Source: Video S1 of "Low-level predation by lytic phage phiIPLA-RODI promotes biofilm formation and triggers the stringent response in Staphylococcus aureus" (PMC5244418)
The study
The authors grow Staphylococcus aureus IPLA 1, a dairy isolate that forms biofilms moderately well, with different doses of the lytic bacteriophage phiIPLA-RODI, to which it is sensitive. They follow both the cells in the liquid and the cells attached to the surface.

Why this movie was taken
It is the live-imaging companion to culture measurements made at set times. Bacteria were given phage at a multiplicity of infection of 10^-3 (10^3 plaque-forming units per well) and followed for 7 h on a confocal laser scanning microscope. There is one greyscale panel, apparently transmitted light; no stain or fluorescent marker is stated for this movie, and no untreated control is shown alongside. For its other confocal images the paper used glass-bottom slides and a 100x oil objective; this is probably the same here. Phage particles are too small to be seen. The frame interval is not stated and no clock is printed. The scale bar is at lower right; its label is hard to read, probably about 7.6 µm.

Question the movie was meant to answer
What happens to the number, appearance and arrangement of the bacteria over time when this dose of phage is present?

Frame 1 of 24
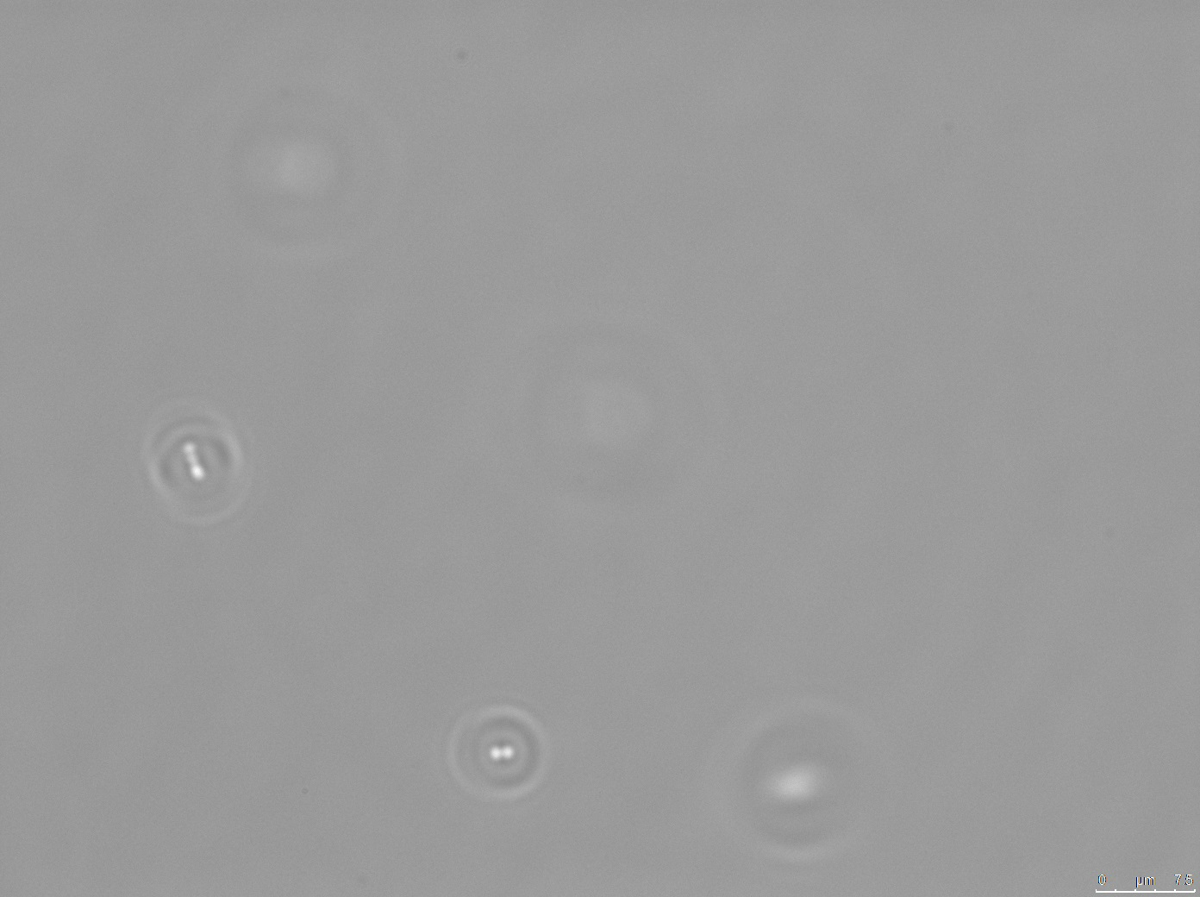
The culture is at its sparse starting point: a few Staphylococcus aureus cells, singly or in small groups, with no attached layer yet. Two groups lie near the focal plane. One is a clear pair of cocci, the other a short row of two or perhaps three, as expected when daughters stay joined after division across a septum. Three blurred objects are probably cells at other depths, still suspended or settling; the rings around them are diffraction, not capsule or matrix.

S. aureus is non-motile, so it reaches the glass by settling and drifting. It then sticks through surface proteins and divides into clusters held together by matrix proteins, polysaccharide and extracellular DNA. From other work, phiIPLA-RODI is a strictly lytic myovirus; phages of its group bind wall teichoic acid, inject DNA, replicate, and burst the cell with holin and endolysin.

At this dose there is about one phage per thousand bacteria, so these cells are very probably uninfected, and nothing here shows lysis. The experiment is a race: bacterial doubling supplies hosts, while each burst multiplies phage. It asks whether phage overtakes growth, and whether survivors or lysis debris, including released DNA, change how cells assemble on the surface.

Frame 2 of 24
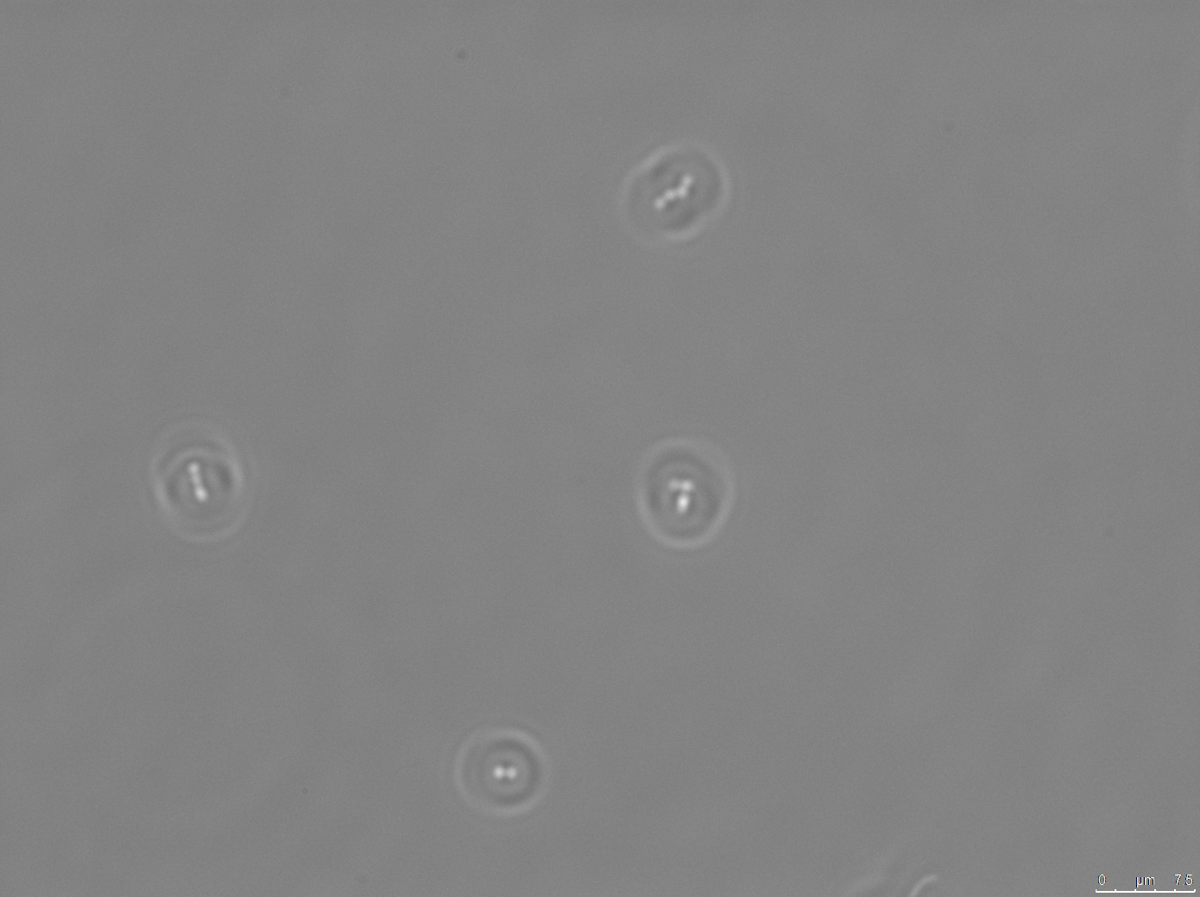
The staphylococci are settling and attaching, with no clear growth yet. The original pair and the short row keep their places relative to each other and their orientations, so both are probably stuck to the glass; their small common shift is stage drift. The three blurred objects have gone from their earlier places, and two new groups now lie near the focal plane: a bent chain of about four cocci and a compact cluster of three or four. These cells probably sank or drifted in, perhaps from among the blurred ones, although identities cannot be traced across this gap. They arrived already joined, so the extra cells in focus reflect recruitment from the liquid rather than division here.

The pair is still two cells and the row has gained no obvious member. If the frames span 7 h evenly, about 18 min has passed, so this fits lag phase or simply less than one division cycle. No attached cell has vanished or faded, so phage killing is not yet visible.

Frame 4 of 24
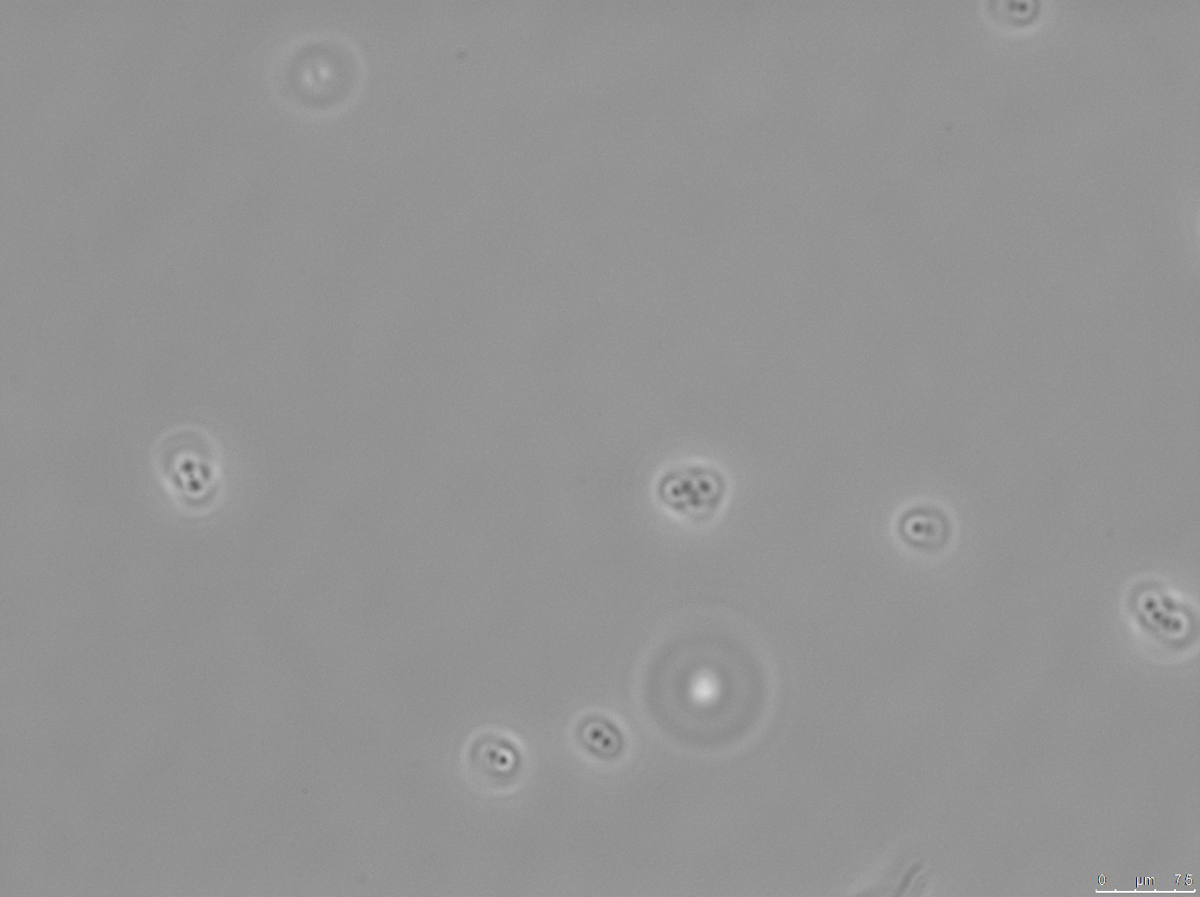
The staphylococci are still settling onto the glass, and the attached founders have not clearly divided. The original pair, the left-hand row and the compact cluster keep their places relative to each other, so all three are held. The focus has moved closer to the cells, turning their centres from bright to dark. In the row, two dark dots lie along the old axis with a fainter one on each side; these side marks follow the dark arcs that flanked the row before, so they are probably diffraction rather than new daughters. The cluster now resolves into about five cocci, but some of these may simply have been hidden earlier. This fits lag phase or a first division cycle not yet complete.

Most of the increase is recruitment: a second pair has settled beside the original one, and more small groups have arrived farther off, while out-of-focus cells remain suspended. The original pair is still two cells but has pivoted, so its hold is probably loose. The bent chain has gone, so I was too quick to count it as attaching; it may have drifted off, and lysis cannot be excluded, though no remnant is visible. The groups that stayed look intact, so phage has not visibly checked them.

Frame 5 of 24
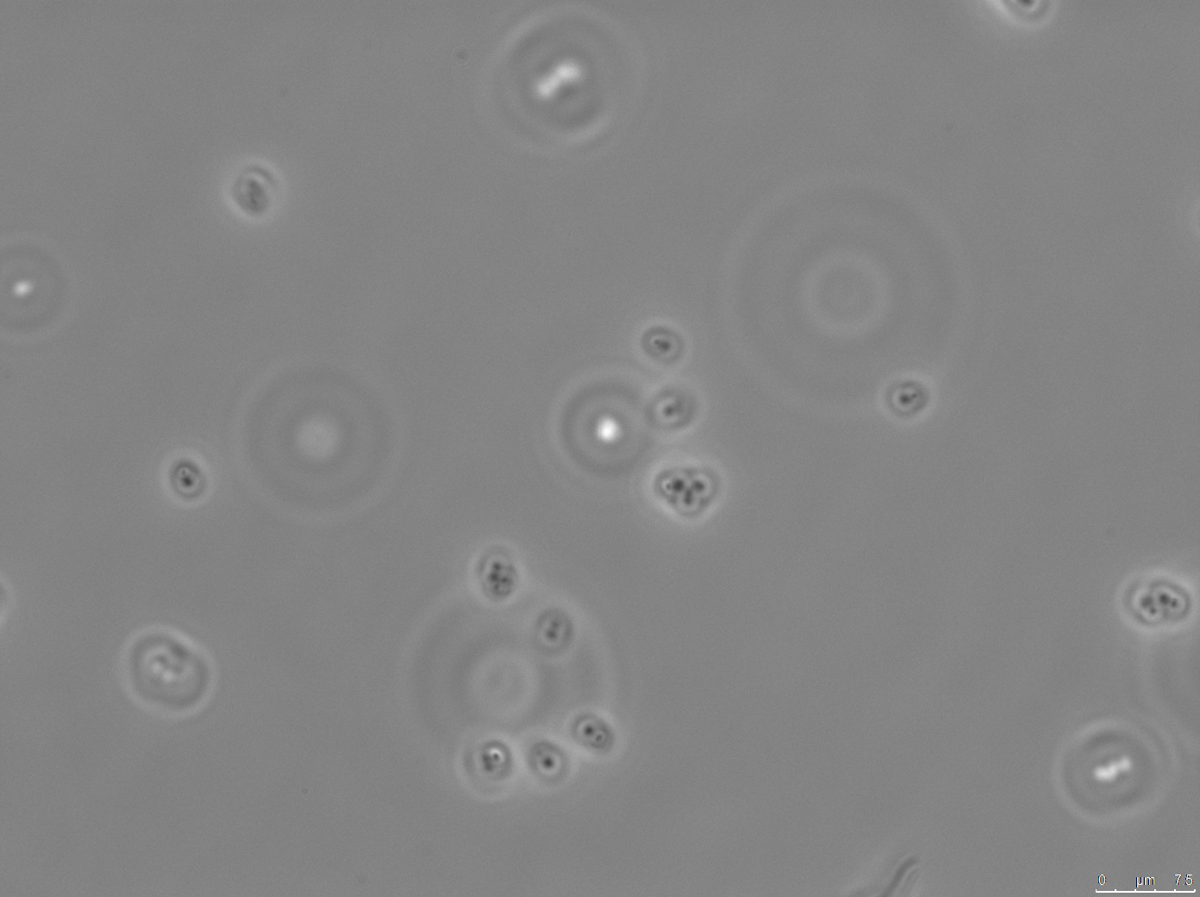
The staphylococcal population near the glass is rising quickly, mainly through arrival. In-focus groups have gone from about seven to about a dozen, and out-of-focus cells from two to roughly eight, so the liquid supply is increasing along with the settled cells. Most newcomers are separate pairs or small clumps, including a tetrad, which points to settling of cells that divided in suspension. So large a rise in one interval (about 18 min if frames are evenly spaced) probably exceeds doubling alone, although one small field is a noisy sample.

The founders are holding on. The left-hand group stays at its place relative to the original pair and, with the focus closer to it, looks like just two cocci, so it has probably remained a pair. The central cluster also stays put with about five cocci and looks slightly fuller, perhaps by a division or by better focus. No founder has been lost and no debris or ghost cells are visible. Any first phage bursts would involve too few hosts to dent growth yet.

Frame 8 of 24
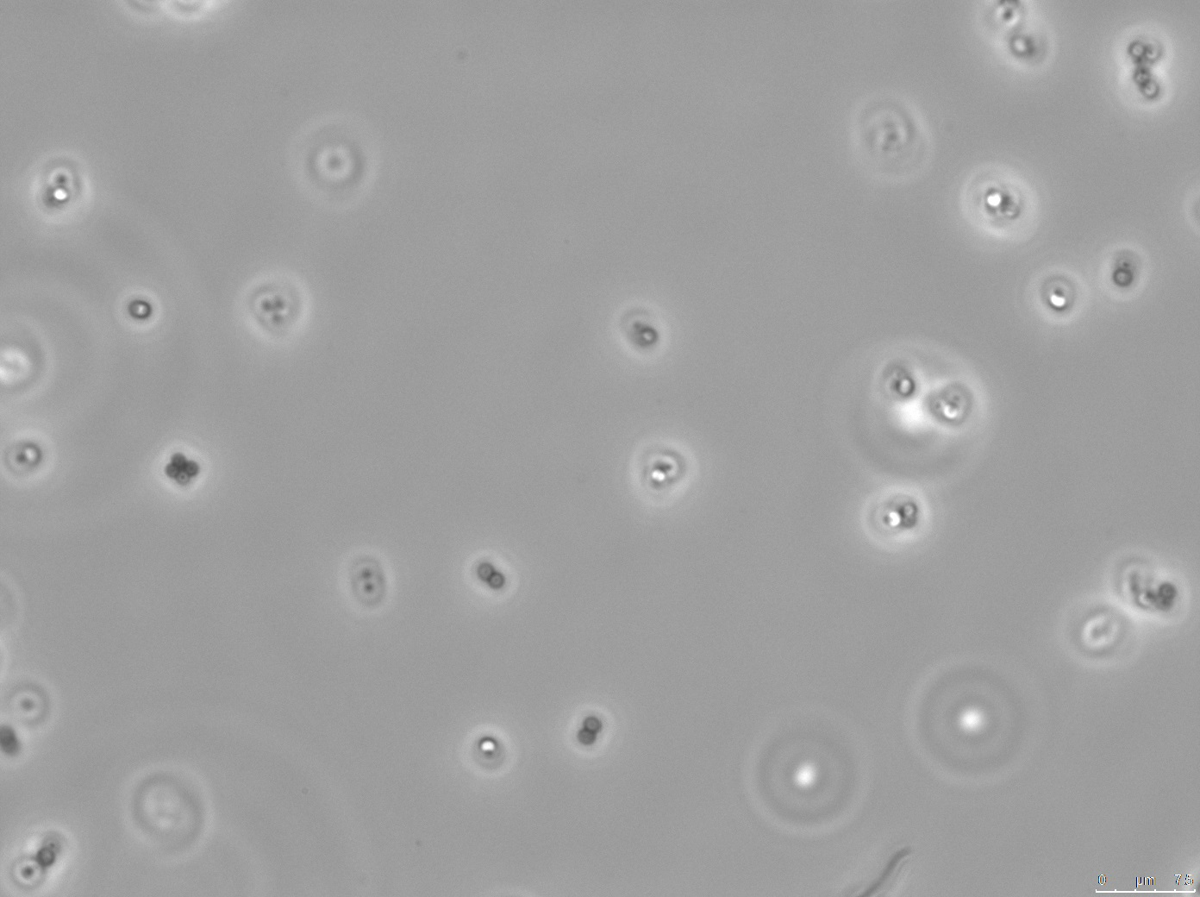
The staphylococci are still outgrowing the phage, with growth on the glass now added to settling. In-focus groups have risen from about a dozen to just over twenty. The clearest sign of division is the left-hand founder group: it has held its place since the start, is still two cocci in the frame before this one, and is now a compact tetrad. That is the first secure division on the glass, about two hours in if frames are evenly spaced, and it suggests a long lag for this group. The tetrad is as expected when daughters divide perpendicular to the previous septum and stay joined [PMC7427965]. Recruitment continues too: a chain now persists at the upper right, and many newcomers arrived already grouped.

Attachment remains partial. The central cluster looks smaller, and the lower pair briefly had three or four cocci before returning to two, so cells are probably being shed or drifting past. The original pair, which became one round profile, may simply have tipped upright. In several groups a bright spot beside darker cocci probably marks a cell above the focal plane, so some clusters may be gaining height.

No ghosts or debris appear, so infection is either rare or not yet productive here; individual losses by lysis cannot be excluded.

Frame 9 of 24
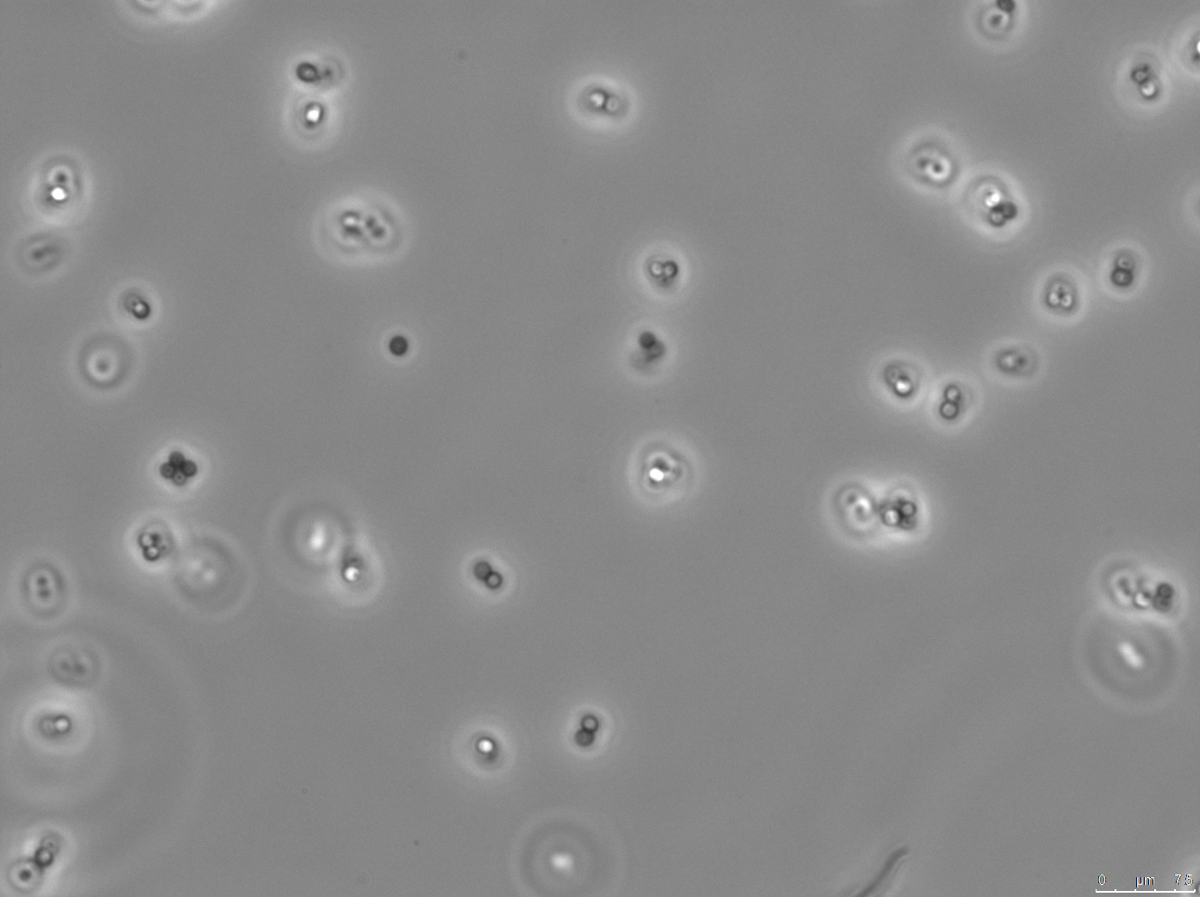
The staphylococci are still gaining ground, mainly by recruitment: in-focus groups rise from just over twenty to about thirty, mostly through newly arrived pairs and small clumps. Some settle beside occupied sites, including a group now touching the right-hand cluster. Chance landing explains this as well as cell-to-cell adhesion does.

Growth on the glass is slower to show. The left-hand tetrad keeps its place and its four cocci, which look slightly larger, so they are probably enlarging before the next division. The nearby round profile now shows two overlapping cocci, supporting a pair standing on end that has tilted, although a recent division is possible.

Attachment is still reversible. Several groups on the left have gone, and the upper-right chain appears to have lost its upper cocci, so its hold was weaker than I suggested. A lone, rather large dark coccus has appeared; it may be near division or an upright pair, and its size alone does not indicate infection. No ghosts or debris mark lysis.

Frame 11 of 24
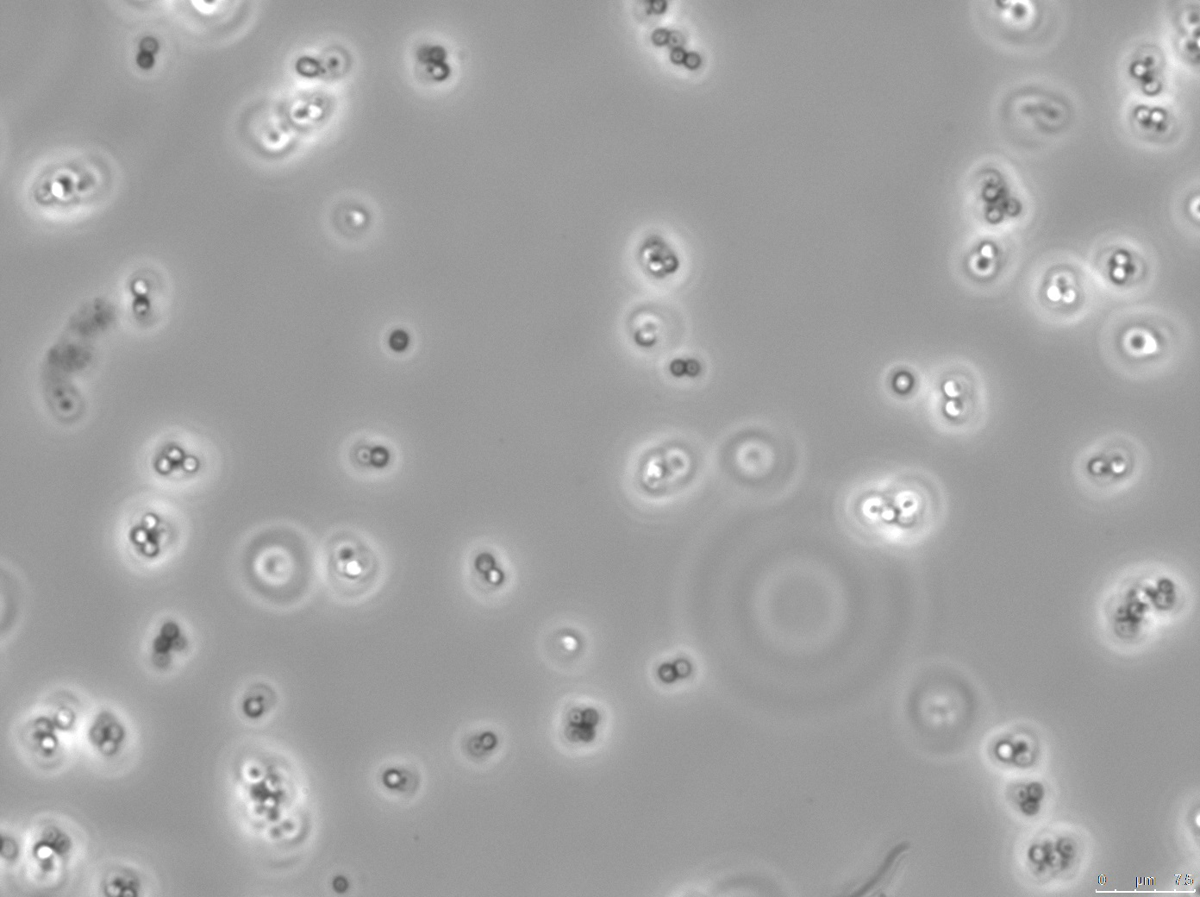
The staphylococci are still outgrowing the phage: in-focus groups rise from about thirty to the mid-forties, mostly in the later part of the interval. Settling supplies most of the gain, now including a loose clump of about ten cocci near the lower left, so larger aggregates are forming in the liquid or detaching elsewhere. Growth in place is also likely, because the small group above the centre goes stepwise from two or three cocci to about five, and one at the upper right reaches about six. The lone dark coccus has not divided, so growth is uneven.

A curved, granular smear has appeared on the left where no cells lay before. Its parts have lost the crisp outline of intact cocci, making it the first candidate for lysis debris: wall remnants and released DNA that drifted in. A moving or defocused clump could look similar, so phage killing is possible but unproven. Neighbouring cells look intact.

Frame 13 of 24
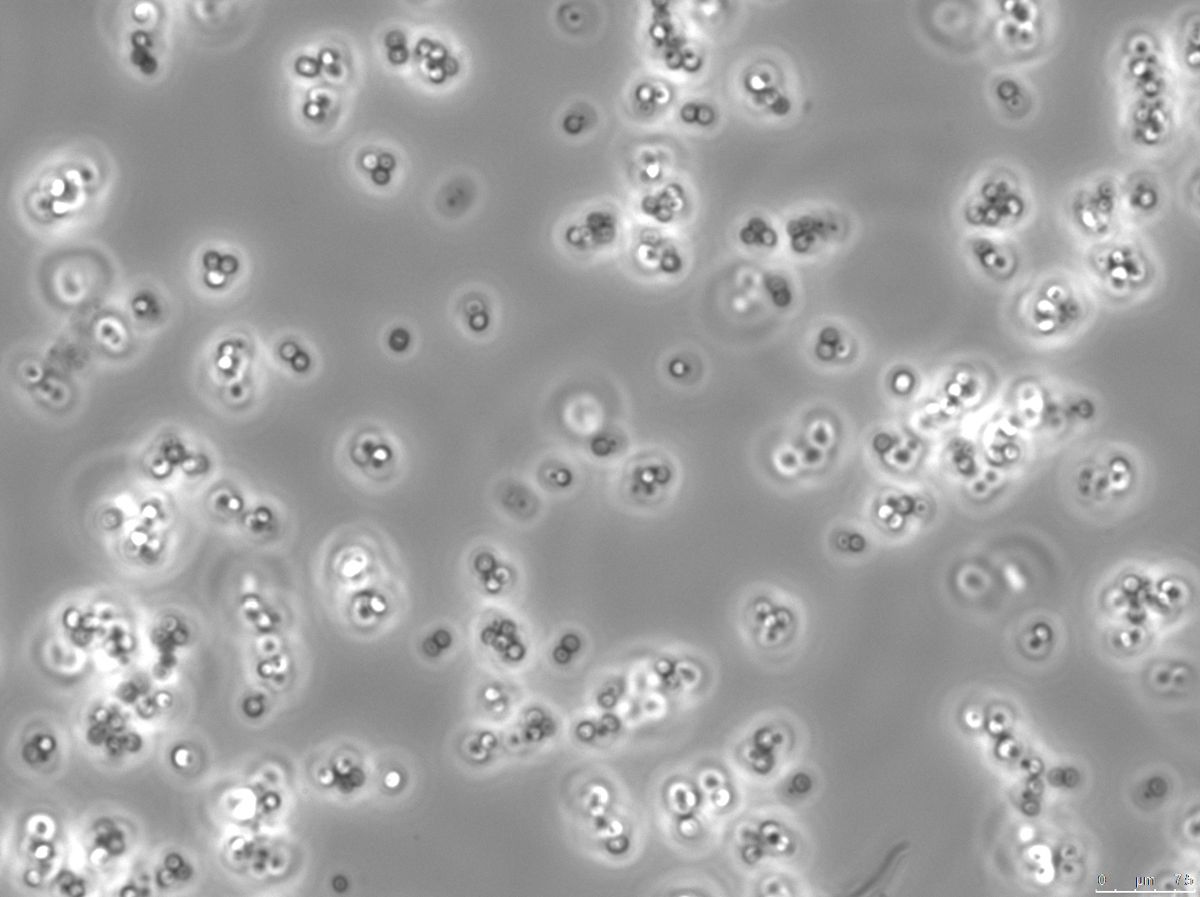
The staphylococci are now building larger aggregates, and growth still outpaces phage killing. Cells near the glass have roughly tripled over the two intervals, by a similar factor in each, as expected of a population growing exponentially. On the right, separate small groups have become one crowded clump as new cells filled the gaps, and a similar one is forming at the lower left. Overlapping bright and dark cocci suggest stacking. Division contributes: two pairs left of centre hold their places and become groups of about four. Arrivals remain important, and whether matrix or mere crowding joins the clumps cannot be told. The lone dark coccus still has not divided, so it may be dormant or dead.

The granular smear is stuck to the glass: its two main lobes stay in the same place, while only the small group at one end is exchanged, for cocci with sharp walls. It looks fainter, but focus and glare from new neighbours also changed. This rules out a passing clump and fits attached debris or damaged cells, although nothing shows that phage made it. Two pale, grainy bodies near the centre and upper left may be lysed ghosts, although defocus could mimic them. Any phage bursts here are still probably too few to check growth.

